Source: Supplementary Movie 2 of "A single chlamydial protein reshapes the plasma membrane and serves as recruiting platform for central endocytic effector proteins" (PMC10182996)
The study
The authors examine CPn0677, a protein the bacterium secretes into human cells early in infection, and test how it behaves with membranes and with host proteins of endocytosis and actin assembly, in cells and in cell-free mixtures.

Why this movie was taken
It is a cell-free test with giant unilamellar vesicles (GUVs) containing the lipid phosphatidylserine (PS) and labelled with Marina Blue. The GUVs were incubated with 3 µM monomeric G-actin labelled with Atto647 for 10 min; then 3 µM FITC-labelled CPn0677 was added and confocal images were taken every 1 min for 10 min. No mini-WASP, Arp2/3 or polymerization buffer is listed for this movie. The frames are a single panel in magenta only, most likely the G-actin Atto647 channel (no label says so); the GUV and CPn0677 colours are not seen in the two frames checked. There are 19 frames, so some may precede the addition of CPn0677; this is not stated. No clock or scale bar is seen in those frames.

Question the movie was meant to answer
Where is the labelled actin relative to the vesicles, and does its distribution change over time when CPn0677 is added?

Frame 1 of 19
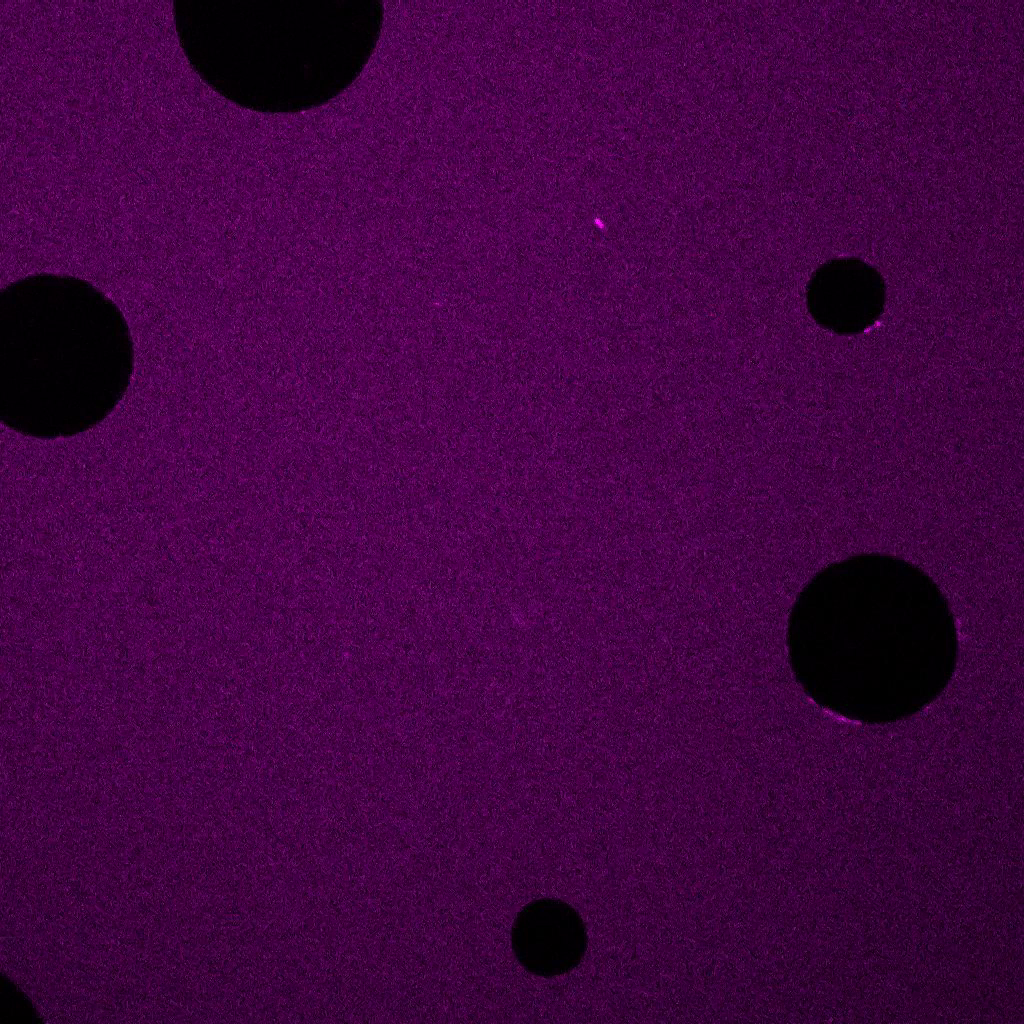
The system is a stripped-down membrane-actin mixture: giant vesicles, each bounded by a lipid bilayer containing phosphatidylserine (PS), sit in a solution of actin monomers. In cells, PS gives the cytoplasmic face of the plasma membrane a negative charge that attracts many proteins. Actin is itself acidic, so monomers should have little affinity for this surface unless something bridges them to it. Monomers also assemble poorly without polymerizing salts or a nucleator, and none is listed here. The experiment asks whether CPn0677, which *Chlamydia pneumoniae* secretes into host cells, can by itself bring actin to the membrane or alter its distribution.

Assuming this signal is the Atto647 label, most actin is now free in solution, filling the space between vesicles almost evenly. The vesicle interiors are dark because the intact bilayers keep the protein out, and no vesicle carries a continuous actin rim. Two vesicles do have short bright patches on part of their outer edge, and a compact bright particle lies away from any vesicle. These are probably small actin aggregates or oligomers, some stuck to membrane, although early local recruitment is possible: the frame does not tell us whether CPn0677 has been added yet.

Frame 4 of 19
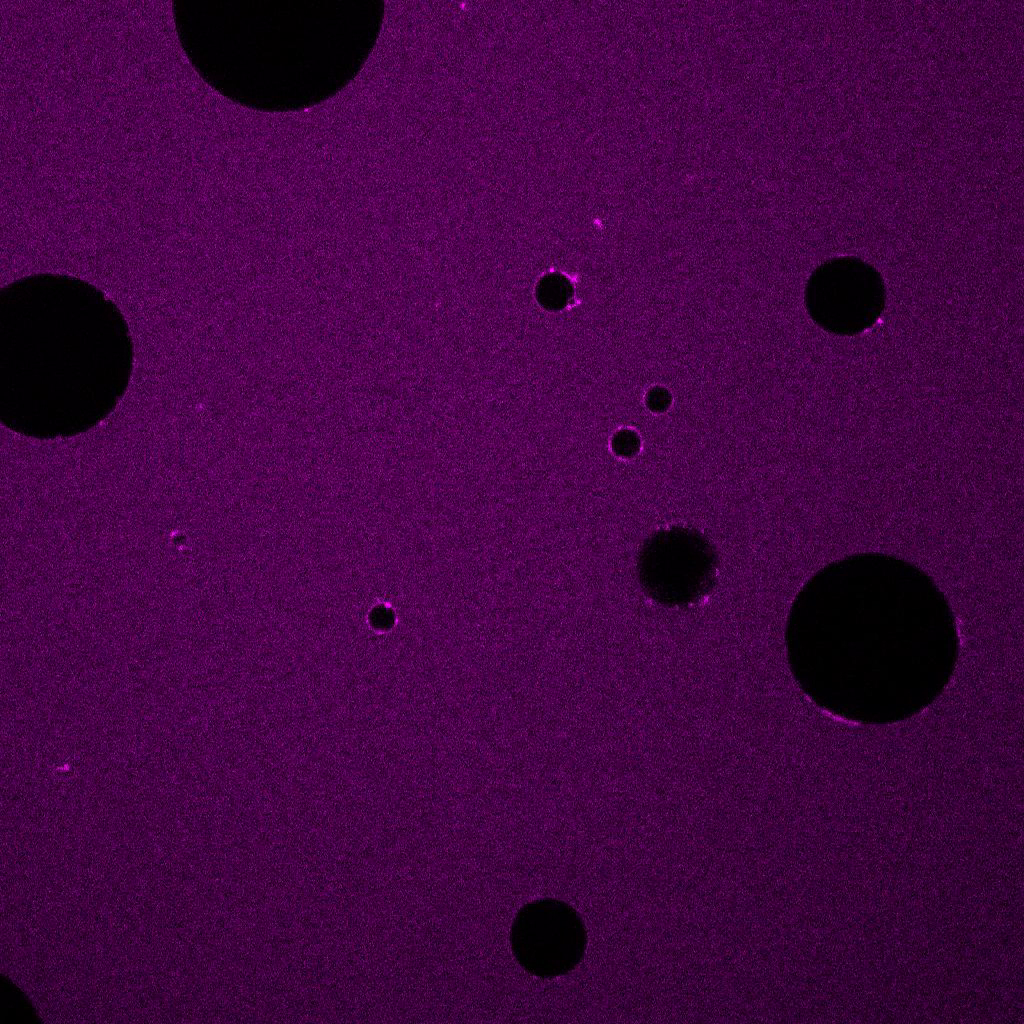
Actin is now found on more membranes, as puncta and partial rims on most and as a thin, nearly closed ring on two of the smallest vesicles, while most of it stays dissolved between the vesicles. The newly visible vesicles, mostly small, probably settled into the imaging plane rather than formed there: several appear within one frame, while the larger ones stay put. Many already carry actin when first seen, so where and when it bound is unknown. A closed ring is what many binding sites spread over a membrane would give, and stuck clumps alone explain it less well.

The best case for ongoing accumulation is the small vesicle nearest the compact particle, which goes from one spot to several clusters over three frames. Its edge also sharpens, so settling could expose clusters already there. The older vesicles' patches grow little, which argues against rapid recruitment everywhere. CPn0677 could be bridging actin to PS, but its addition is unmarked, and sticking aggregates would look similar to the puncta. Dark interiors show that the bilayers still exclude actin. The compact particle hardly moves, so it is probably attached to the chamber surface.

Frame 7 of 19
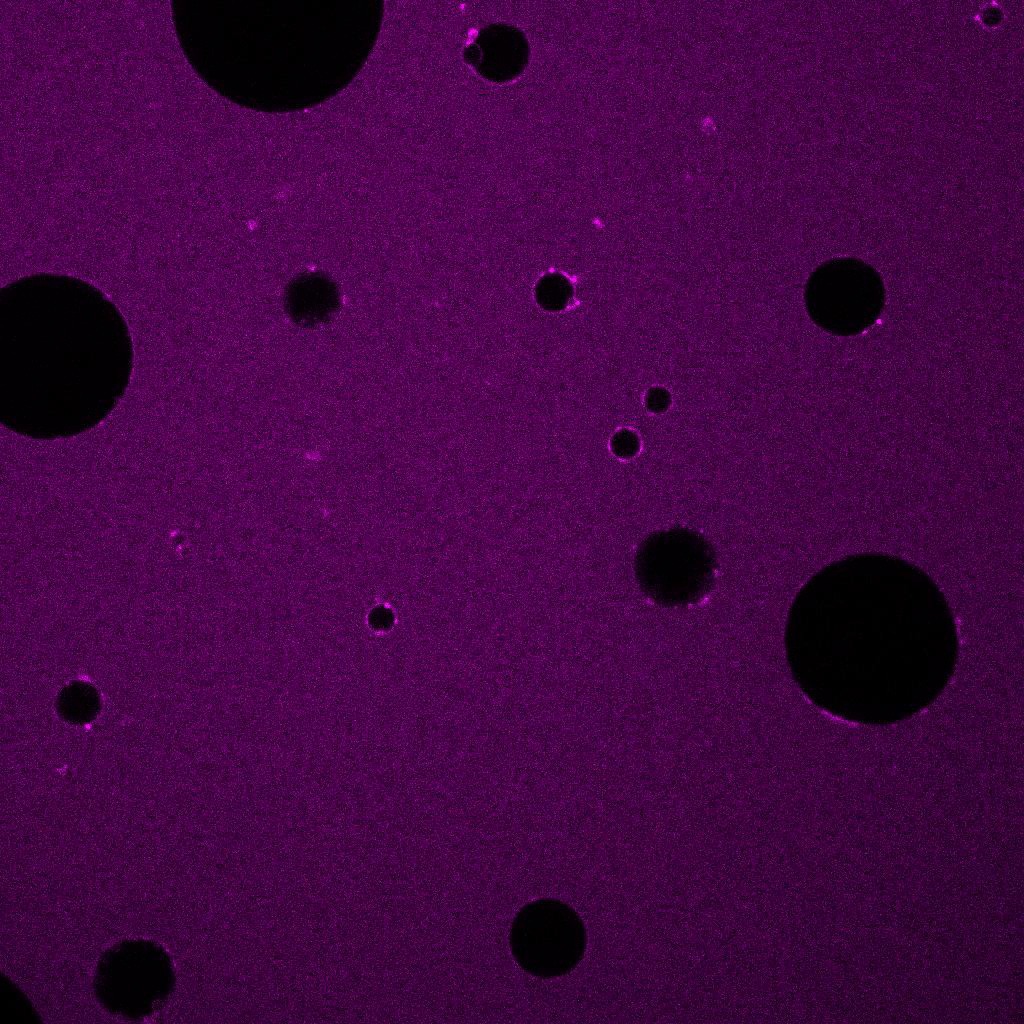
Actin stays clustered on membranes already in view, with little sign of new recruitment, while more vesicles arrive carrying actin. The small vesicle near the compact particle keeps nearly the same clusters at the same places, so its earlier gain looks more like settling into focus or a brief burst than steady accumulation. Lipids diffuse quickly in a fluid bilayer, so patches that stay put are probably large or cross-linked assemblies, or are held in place by contact with the chamber.

Five vesicles have entered. One goes from a small, blurred profile to a larger, sharp one within a frame, as expected of a sphere sinking through the imaging plane. It carries a smaller vesicle, with a bright actin cluster at their junction. That cluster could be gluing the two membranes together or could simply have lodged there. The solution between vesicles shows no clear actin loss, so most actin remains unbound, and CPn0677's contribution remains unresolved.

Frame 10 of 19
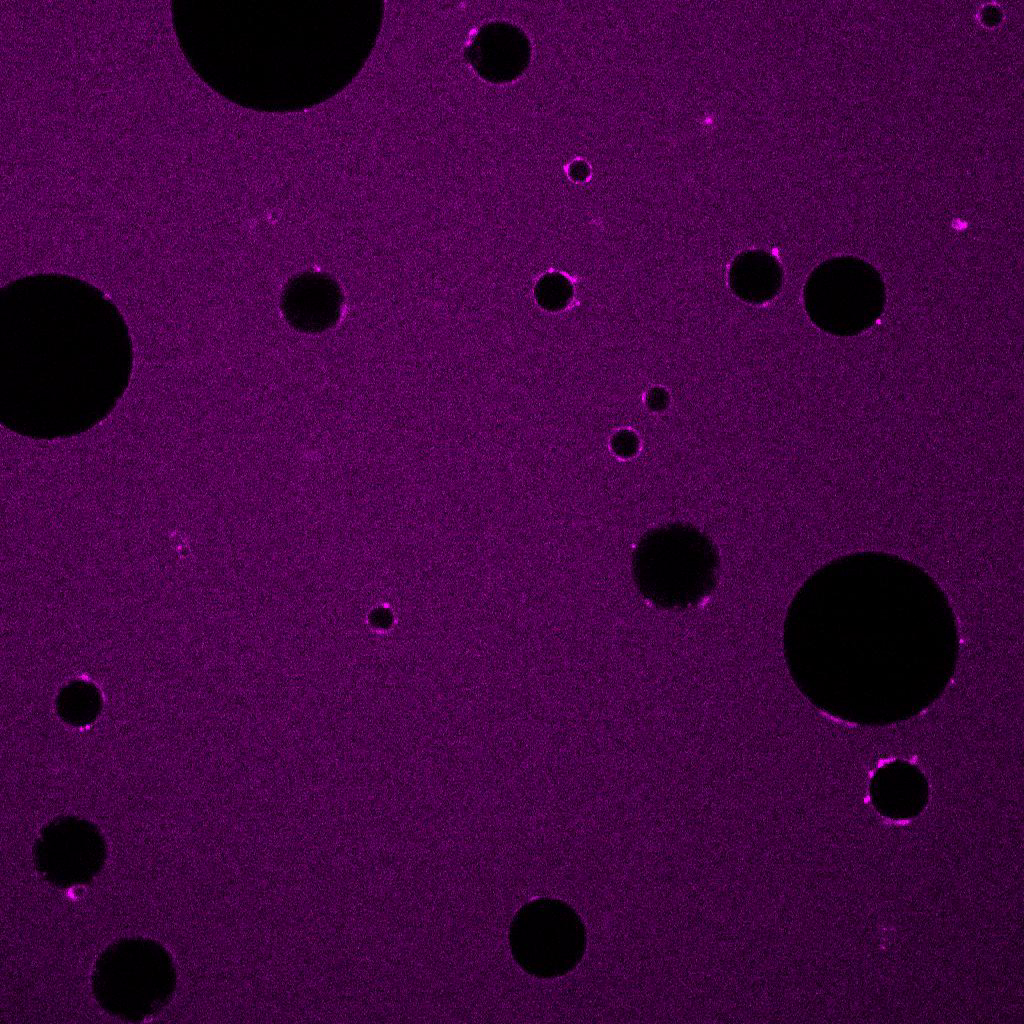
Actin is still spread unevenly among vesicles that share one solution, so contact time alone cannot explain how much each carries. Four more vesicles arrive, and the one settling beneath the largest right-hand vesicle has several thick clusters, while older, larger neighbours keep nearly bare membranes. More likely, vesicles pick up actin clumps by chance collisions, differ in PS content or were coated while still suspended. The newcomer's clusters rearrange as its profile widens, which fits rolling or sinking better than local assembly.

The bare-looking membranes are nevertheless changing. On two older vesicles whose profiles have kept nearly the same width, the median rim was 1 and 5% above the solution at frame 1 and is now about 10 and 17% above it. A slow, even gain of actin would do this. Slightly sharper focus on the edge probably adds to it, and CPn0677 bridging actin to PS is one possible cause.

Another newcomer carries a small vesicle with bright actin beside it, a second case that modestly supports actin-rich clumps bridging membranes. In the earlier pair, the boundary between the partners is no longer distinct, although the cluster remains; the smaller one probably shifted out of plane, but fusion is possible. Dissolved actin shows no depletion.

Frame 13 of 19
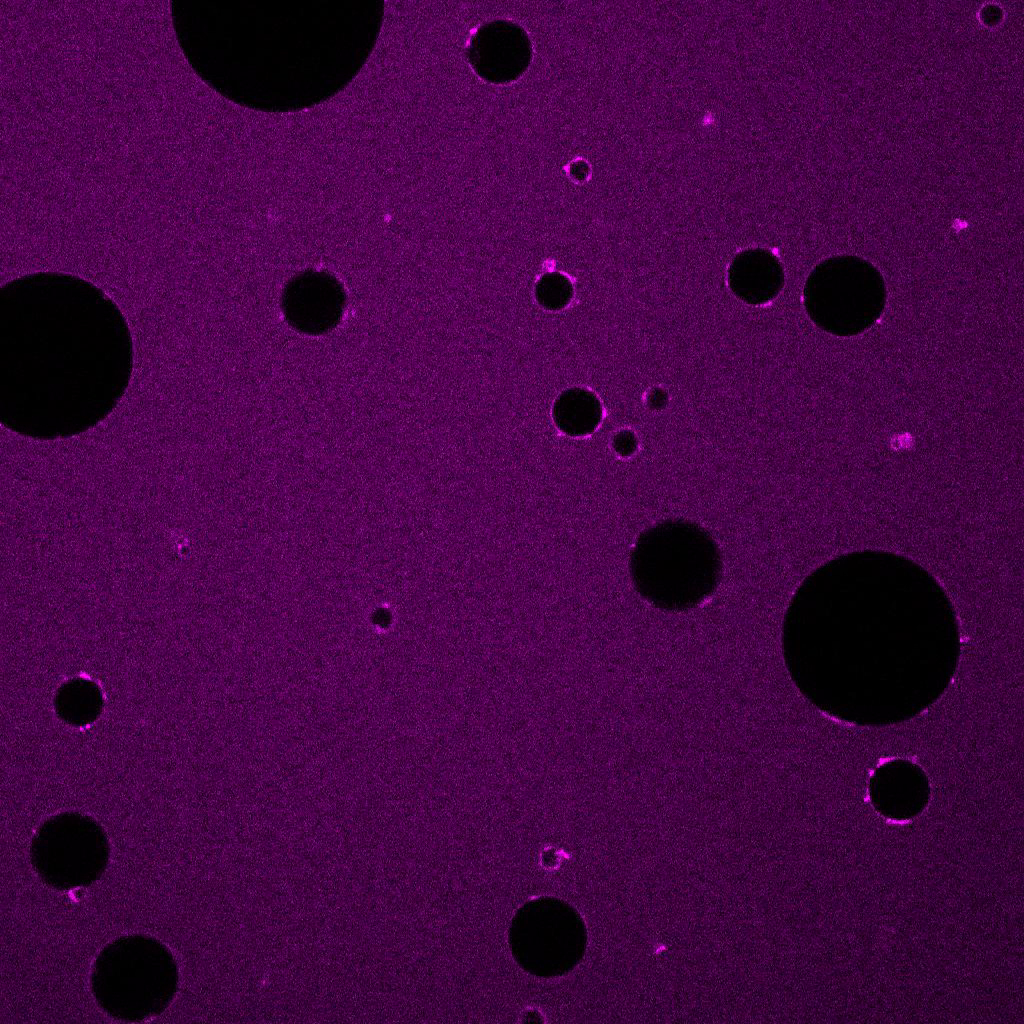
Actin is reaching membranes in two ways: clumps join vesicles by contact, and a faint rim slowly brightens on vesicles that have been in view for many frames. A vesicle that already carried several clusters gains a lumpy body on its rim between frames 11 and 12. By frame 13 this looks like a tiny ring of actin with a darker centre, probably an actin-coated small vesicle that landed there. This supports actin clumps acting as sticky contacts, though local assembly is not excluded.

Elsewhere, a medium vesicle appears beside two small ones already carrying clusters, with actin round most of its edge, and several small clumps and vesicles arrive labelled. Meanwhile, small vesicles shrink and dim while several larger ones widen slightly and lose ragged edges. This fits an upward focus shift through spheres resting on the floor, not actin loss. Such a shift also favours a hidden partner over fusion in the earlier pair, whose remaining bulge has nearly flattened. It sharpens the larger rims too, but the bottom vesicle, whose width hardly changes, still goes from no measurable rim at frame 1 to about 15% above the solution, so some of the brightening is probably real binding.

Dissolved actin stays abundant, so any CPn0677 effect moves only a small share of it.

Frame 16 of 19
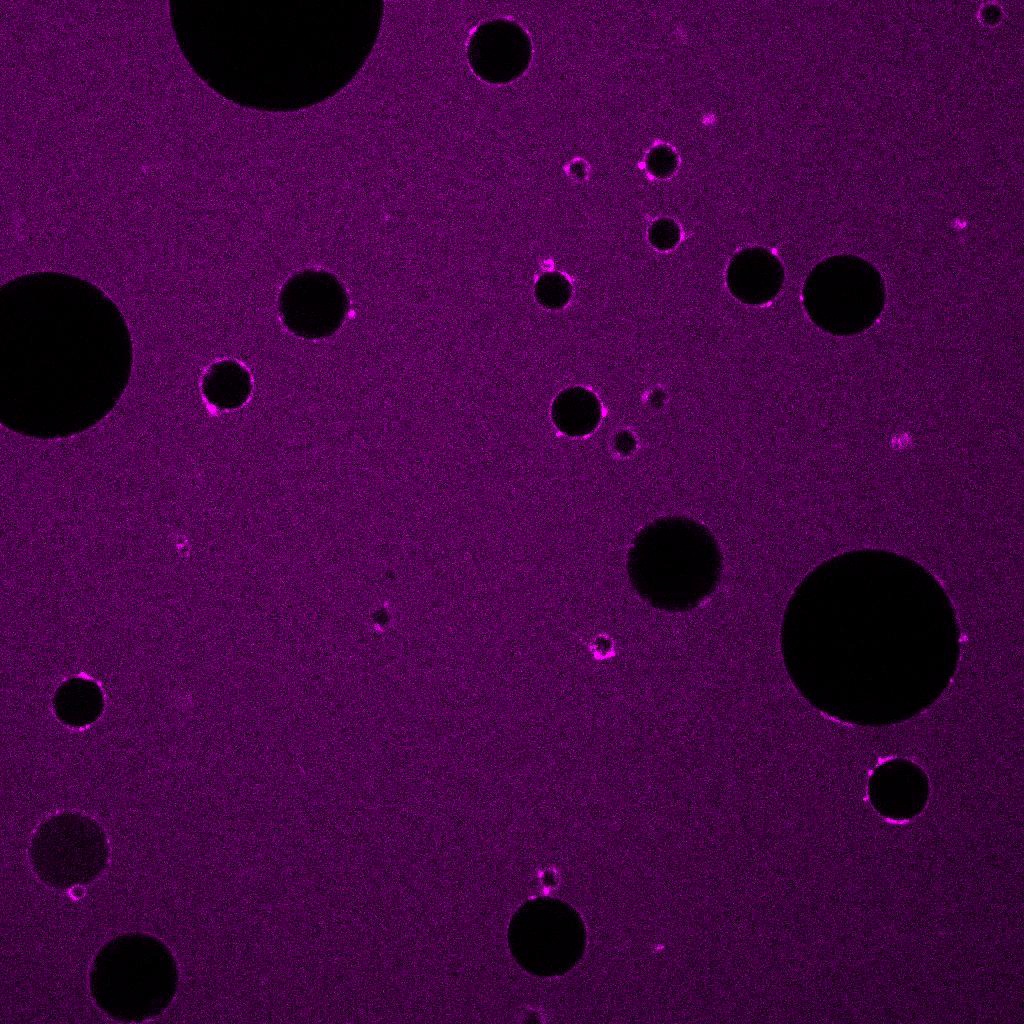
One vesicle's bilayer has become leaky, so labelled material from the solution now enters its lumen. The lower-left vesicle with a tiny actin-rimmed partner is dark through frame 14, reaches about a quarter of the solution's signal by frame 15 and about 40% by frame 16. Its outline stays round, which rules out bursting. A large, lasting tear should let a small protein equilibrate within seconds, so narrow or briefly open pores are more likely. The even haze suggests dissolved actin, or possibly free dye, rather than filaments. With its lumen no longer black, a thin actin rim stands out around the membrane. CPn0677 could be disturbing this membrane, but its neighbours remain sealed, so a chance defect or damage at the contact is equally possible.

Actin-rich contacts also continue to form: a small actin-coated vesicle near the bottom moves against a larger one, with a bright cluster at their junction, supporting sticky adhesion. Newcomers now arrive with closed rims about 1.6 to 1.7 times the solution's signal, brighter than most early arrivals, as expected if vesicles gather actin while suspended. Rims on established vesicles keep brightening slowly beneath their patches, and the actin outside shows no depletion.

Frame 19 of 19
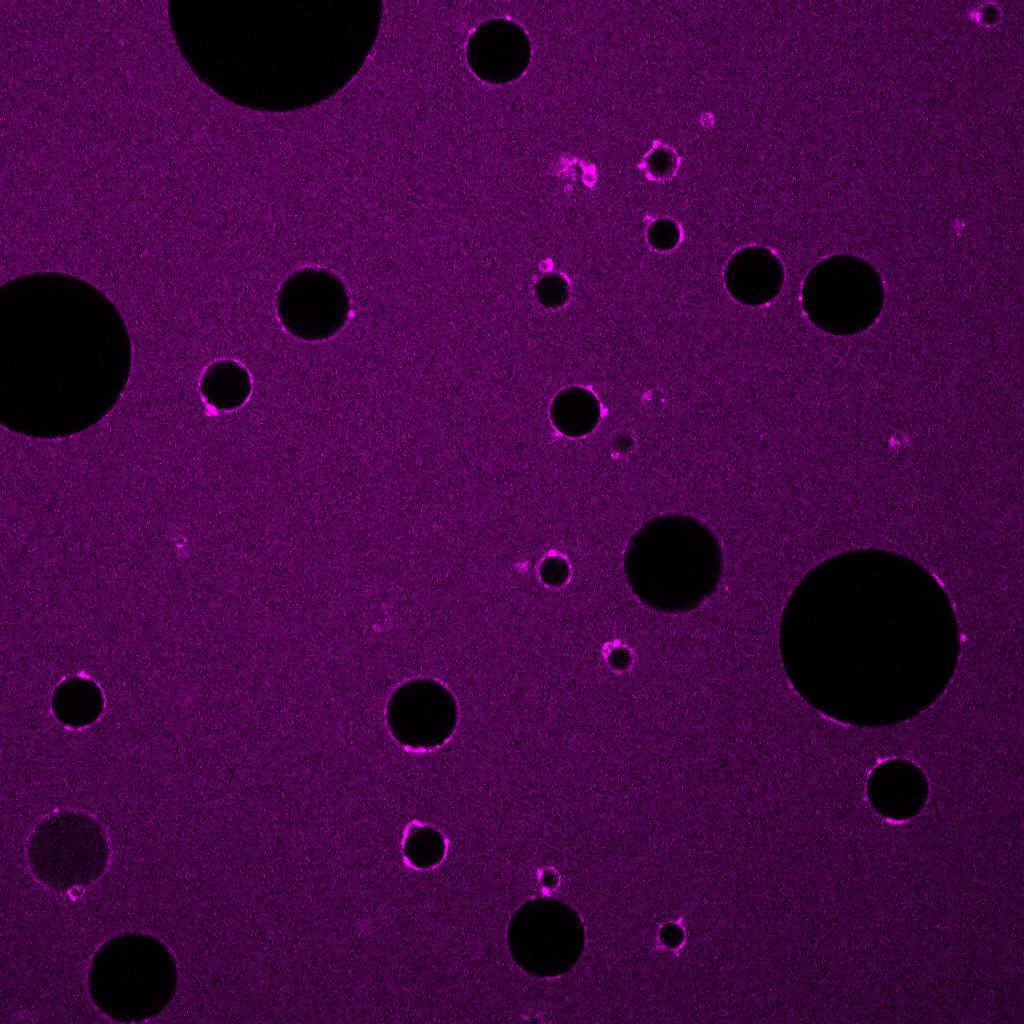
The leaky vesicle has stopped filling short of balance: its lumen goes from about 40% of the solution's signal at frame 16 to 44% at frame 17, then levels off near 46%. Resealing would explain this. So would a pore that stays open but passes only part of the labelled material, such as free dye, while holding back actin, so the plateau does not show which. Neither points specifically to CPn0677, since the neighbours stay dark.

Actin continues to arrive on vesicles that enter the plane already coated. Two small ones appear by frame 17 with rims about twice as bright as the solution, and at least two more by frame 18. The largest newcomer first shows a nearly complete, patchy rim; as it settles and its profile widens, the bright patches shift, so rolling explains this better than new binding. A small vesicle near the top gives way to a clump of actin and tiny rings in one frame, fitting aggregation or a landing cluster.

Resident membranes have also gained actin since the start. Two vesicles of nearly constant width now carry thin rims a little over 20% above the solution, against 1 to 5% at frame 1; the largest ones gained less. Slow, even binding is the likeliest reason, helped by sharper focus. Most actin remains dissolved, and this channel alone cannot assign the gain to CPn0677.

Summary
This cell-free system places PS-containing vesicles in labelled actin monomers, with no listed nucleator or polymerizing buffer. Throughout, the bilayers mostly exclude actin, which stays abundant in solution. At frame 1 only two vesicles carry clear actin patches and none has a rim. From frame 2 more vesicles come into view bearing puncta, partial rims or, on the smallest, nearly closed rings, and arrivals continue through frame 19. Most bound actin before entering the plane, and those arriving from frame 14 on mostly carry brighter rims than those arriving at the start. Resident vesicles change slowly: on two that keep nearly the same width, the median rim rises from 1 to 5% above the solution at frame 1 to a little over 20% at frame 19, and the largest vesicles gain less.

Actin-rich contacts form between some vesicles: a lumpy body joins a decorated vesicle between frames 11 and 12, and a small coated vesicle moves against a larger one between frames 13 and 16. This suggests that actin clumps make membranes sticky. One vesicle, dark through frame 14, fills to about 40% of the solution's signal by frame 16 and levels off near 46%, consistent with a transient or size-selective pore. A slow focus shift dims small vesicles and sharpens the edges of larger ones. Images are stated to be one minute apart, but without a clock or a marked addition, frame numbers cannot safely be converted into minutes after CPn0677.

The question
The movie answers partly. If this is the Atto647 channel, most actin lies outside the vesicles, with a minority on their membranes as patches and thin rims. Its distribution does change: membrane-associated actin becomes more common between frames 1 and 19, chiefly because coated vesicles enter the plane, and also because rims brighten slowly and smoothly on vesicles in view from the start. Sharper focus can explain part of that brightening, but not readily rims that end clearly above the solution on vesicles of nearly constant width. The solution shows no depletion; its signal rises by 7 to 8%, so the share of actin bound must be small. The pattern fits slow, weak recruitment and argues against rapid, heavy coating of every vesicle.

Whether CPn0677 causes the change is not shown here: its addition is unmarked, its channel is absent, and there is no actin-only control. In the study's mixture with mini-WASP and Arp2/3 but no CPn0677, rims on some vesicles also brighten, so a rising rim is not by itself specific. In other work, this protein, later named SemD, binds PS through an amphipathic helix and has two predicted WH2 domains for binding actin monomers (PMC11344771), which would make it a plausible bridge.

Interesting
1. Small vesicles often carry more actin for their size than large ones (frames 2 to 19). A curvature-sensitive binder could explain this, as could later settling or different PS content. Confidence is moderate for the pattern, low for the cause. Size-sorted vesicles with measured PS, imaged as 3D stacks with and without CPn0677, would test it.

2. Actin clusters sit at several vesicle contacts (frames 7, 10, 16 and 19), so clumps may crosslink membranes. Co-localization is fairly clear; adhesion is only a guess. Counting contacts with and without actin or CPn0677, and pulling pairs apart with micropipettes, would test it. Phalloidin would help reveal whether the clumps contain filaments, though it can itself stabilize them.

3. One vesicle admits label and then stops filling at less than half the outside signal while its neighbours remain dark (frames 15 to 19). Either the pore resealed or it passes only small label such as free dye; a link to CPn0677 is very uncertain. Dyes of graded size added before and after the leak would separate these, and protein-free controls would give the spontaneous rate.

